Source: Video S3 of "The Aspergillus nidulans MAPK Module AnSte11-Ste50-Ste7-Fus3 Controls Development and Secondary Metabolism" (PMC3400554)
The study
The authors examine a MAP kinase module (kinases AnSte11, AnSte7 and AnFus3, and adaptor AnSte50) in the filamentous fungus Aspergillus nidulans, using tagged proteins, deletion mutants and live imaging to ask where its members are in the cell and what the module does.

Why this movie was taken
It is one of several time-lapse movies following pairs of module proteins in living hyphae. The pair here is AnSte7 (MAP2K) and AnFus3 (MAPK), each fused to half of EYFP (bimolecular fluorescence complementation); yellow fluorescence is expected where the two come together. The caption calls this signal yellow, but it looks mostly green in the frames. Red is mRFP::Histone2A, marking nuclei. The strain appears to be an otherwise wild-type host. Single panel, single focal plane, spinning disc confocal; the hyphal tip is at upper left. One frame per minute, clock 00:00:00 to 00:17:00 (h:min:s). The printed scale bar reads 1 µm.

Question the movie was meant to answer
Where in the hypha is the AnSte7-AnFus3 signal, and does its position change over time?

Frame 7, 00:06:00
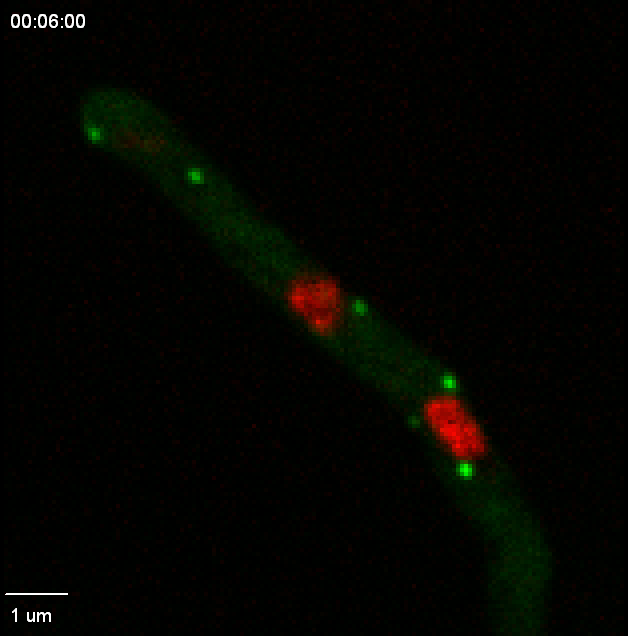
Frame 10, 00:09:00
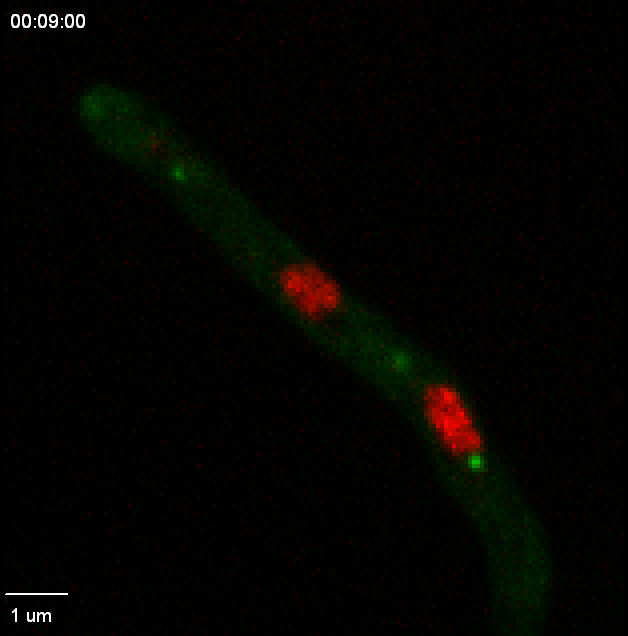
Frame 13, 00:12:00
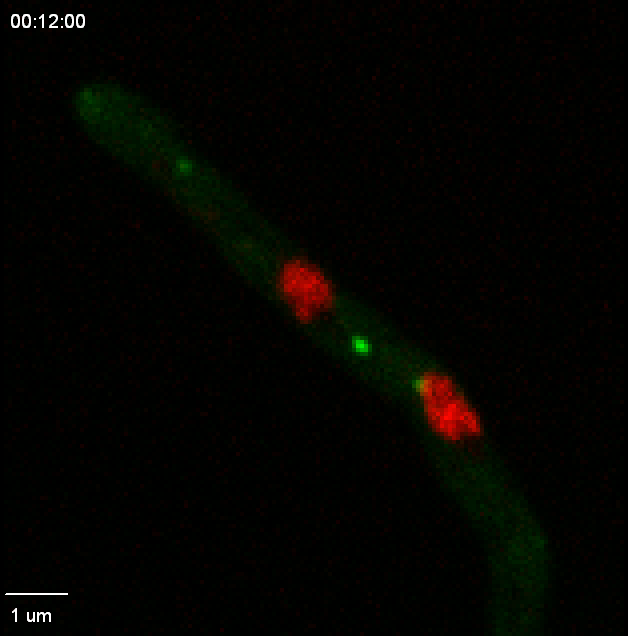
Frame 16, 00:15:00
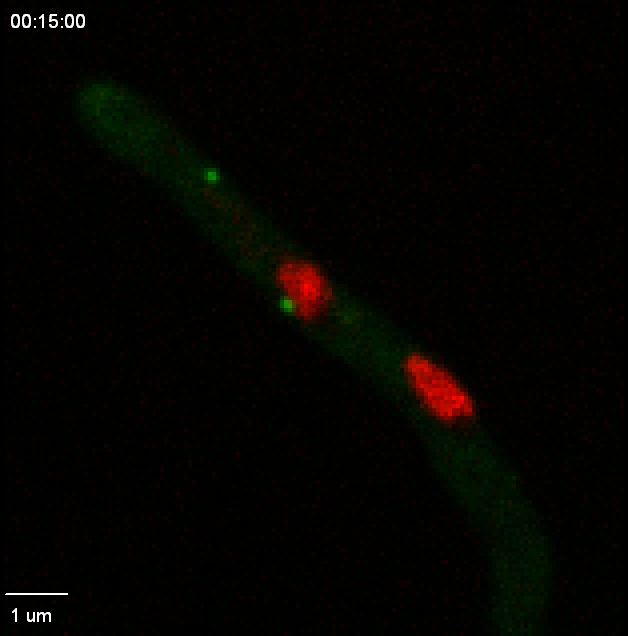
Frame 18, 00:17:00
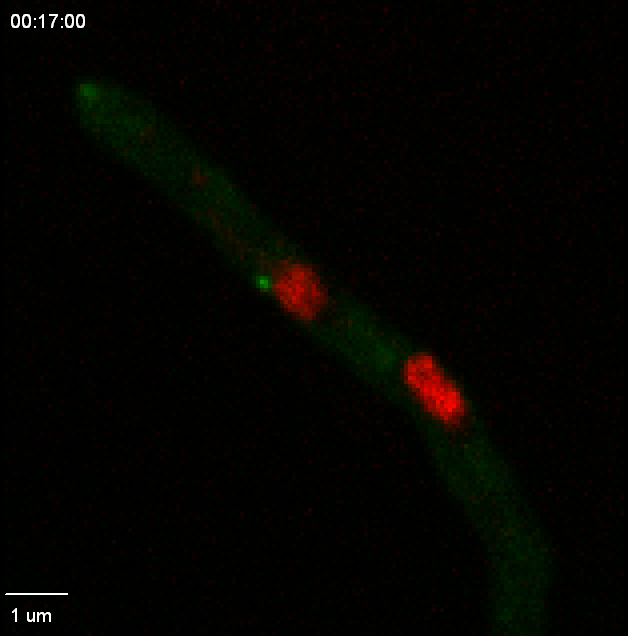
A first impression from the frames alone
One AnSte7-AnFus3 cluster may leave one nucleus and dock at another without unloading. Frames: a bright spot lies tipward of the next nucleus back at 10 min and touches its tipward end at 11 min. At 12-13 min a similarly bright spot sits about midway between the nuclei. A spot then nears the nearer nucleus at 14 min, abuts its flank at 15 min and lies off its tipward flank at 17 min. Inference: if this is one object, one envelope contact does not use up a cluster, and a single carrier could serve several nuclei in the shared cytoplasm. The background frames the pair as part of a signalling module; serial sampling of nuclei would be an added behaviour. The 11 to 12 min step is the weakest identity link.

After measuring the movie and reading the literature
Signalling-protein spot visits two nuclei in turn
In one fungal filament, one bright spot containing two signalling proteins appears to touch a nucleus and then travel to the next, but the paper already shows this in these same frames, and the movie cannot tell whether the spot delivered anything on the way.

The tests that would settle this cannot be run on the file: continuous z-tracking for identity, an envelope marker for docking, and a reversible or photoconvertible label for unloading.

What is seen, for one spot in one hypha: a bright AnSte7-AnFus3 spot lies tipward of the farther nucleus at 10 min and 6 px from its histone edge at 11 min. A spot of matching brightness is midway between the nuclei at 12 and 13 min, nears the nearer nucleus at 14 min, abuts it at 15, overlaps it at 16 and lies off its tipward flank at 17 min. Noise, repeated frames and saturation do not explain it.

That these are one object is inferred. For it, only one spot per frame is in the 25 to 29k flux class from 10 to 13 min, and the dim spot beside it at 11 min stays behind. Against it, 11 to 12 min is the longest step (79 px), a second bright spot at the same nucleus goes undetected exactly from 10 to 12 min, and flux is a poor identity mark: isolated spots change by SD 0.82 log2 units per minute (16 links). I put single identity at 0.7. Directed motion is not shown (sign-flip P 0.06 to 0.13, post hoc).

'Without unloading' is not supported. Flux holds across first contact (28.7k to 27.1k) but halves at 14 min, before the second contact. The paper's mean of about 9 molecules per complex (Fig S6) means small losses would be lost in this noise. BiFC is usually irreversible (established knowledge). Other movies disagree: the S5 spot is as bright after its nucleus as before, but S1 and S4 spots dim at the second nucleus, where unloading, bleaching and defocus cannot be separated.

Nucleus-to-nucleus trips recur in 2 of 5 other movies (S1, S4) and a spot at a nucleus, then away from it, in 4 of 5 (S1, S2, S4, S5); S6 shows no trip in its 36 frames. None images this protein pair.

The paper reports the event. Fig S7A shows this movie at 6, 10, 11, 14, 16 and 17 min with arrows on this spot and its reversal, and the text says the pairs reached the first nucleus and advanced to the next. Figs 6 to 9 and S6 add static location, colocalisation, movement of other members and pooled intensity. Nearest other opened papers: endosome-borne Crk1 (PMC4205857) and oscillating MakB (PMC10522335).

What is left is a caveat: the figure omits 12 and 13 min, where identity is weakest, and retention was not measured. Low further interest.

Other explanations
1) Identity swap, about 0.25. A second bright spot sat distal to the farther nucleus at 6 to 9 min (29.0k, 24.3k, 17.7k, 18.3k), is not detected there at 10 to 12 min even at low threshold, and a weaker one (6.2k, 7.0k) appears at 13 and 14 min. It could be the 11 min spot, with the 10 min spot reappearing at 12 min about 40 px away. Against: needs two matched spots trading places in and out of focus. A second possible swap is at 13 to 14 min: mover 27.6k to 15.6k while a spot at the farther nucleus goes 9.1k to 14.9k. 2) Undirected motion and chance proximity: not excluded. Sign-flipping the axial steps gives P=0.125 (10 to 17 min) and 0.0625 (11 to 17 min), on a window chosen after the fact. This can be true together with one identity. 3) Passing above or below a nucleus rather than docking: not excluded. 4) Partial unloading: cannot be tested; noise too large. 5) Noise, repeated frames or whole-field drift: rejected.

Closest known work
PMC3400554 (source, opened): same movie, frames, spot and internuclear movement; left over is only the unshown claim that content is retained at contact. PMC4205857 (passages opened): in Ustilago the MAPK Crk1 rides motile early endosomes in tip-to-nucleus signalling; same idea of a moving MAPK carrier, different kinase and organism, and not successive nuclei in the passages read. PMC10522335 (passages opened): MakB is recruited to nuclei in oscillations of about 2 min; recruitment, not a travelling spot. PMC6224500, PMC7202998, PMC7223695 (search openings only): later work on this module and HamE; spot tracking not checked.

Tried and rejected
Flux as an unloading test: rejected. Per-minute changes of isolated spots have SD 0.82 log2; one subapical spot has CV 0.28; the bright spot, if one object, reads 24.8k, 6.4k, 25.3k at 8, 9, 10 min. S5 (AnSte11-Ste7, 1 spot): 33.6k and 25.5k before, 35.2k and 24.3k at the nucleus, 22.9k then 33.7k to 35.7k after; this speaks for persistence through contact, but peaks clip at 255 in several frames and the pair has no labelled AnFus3. S4: 16.6k to 21.9k through leaving the first nucleus, peak clipped throughout, then falls to 13.4k and 10.5k at the second nucleus and is lost, with general dimming of the field; this goes against retention or reflects bleaching or focus. S1: docked spot falls from 34.6k to 9 to 16k while the tip spot stays near 30k; also against retention, or defocus. S2: other spots too changeable to link. Directional bias: not significant.

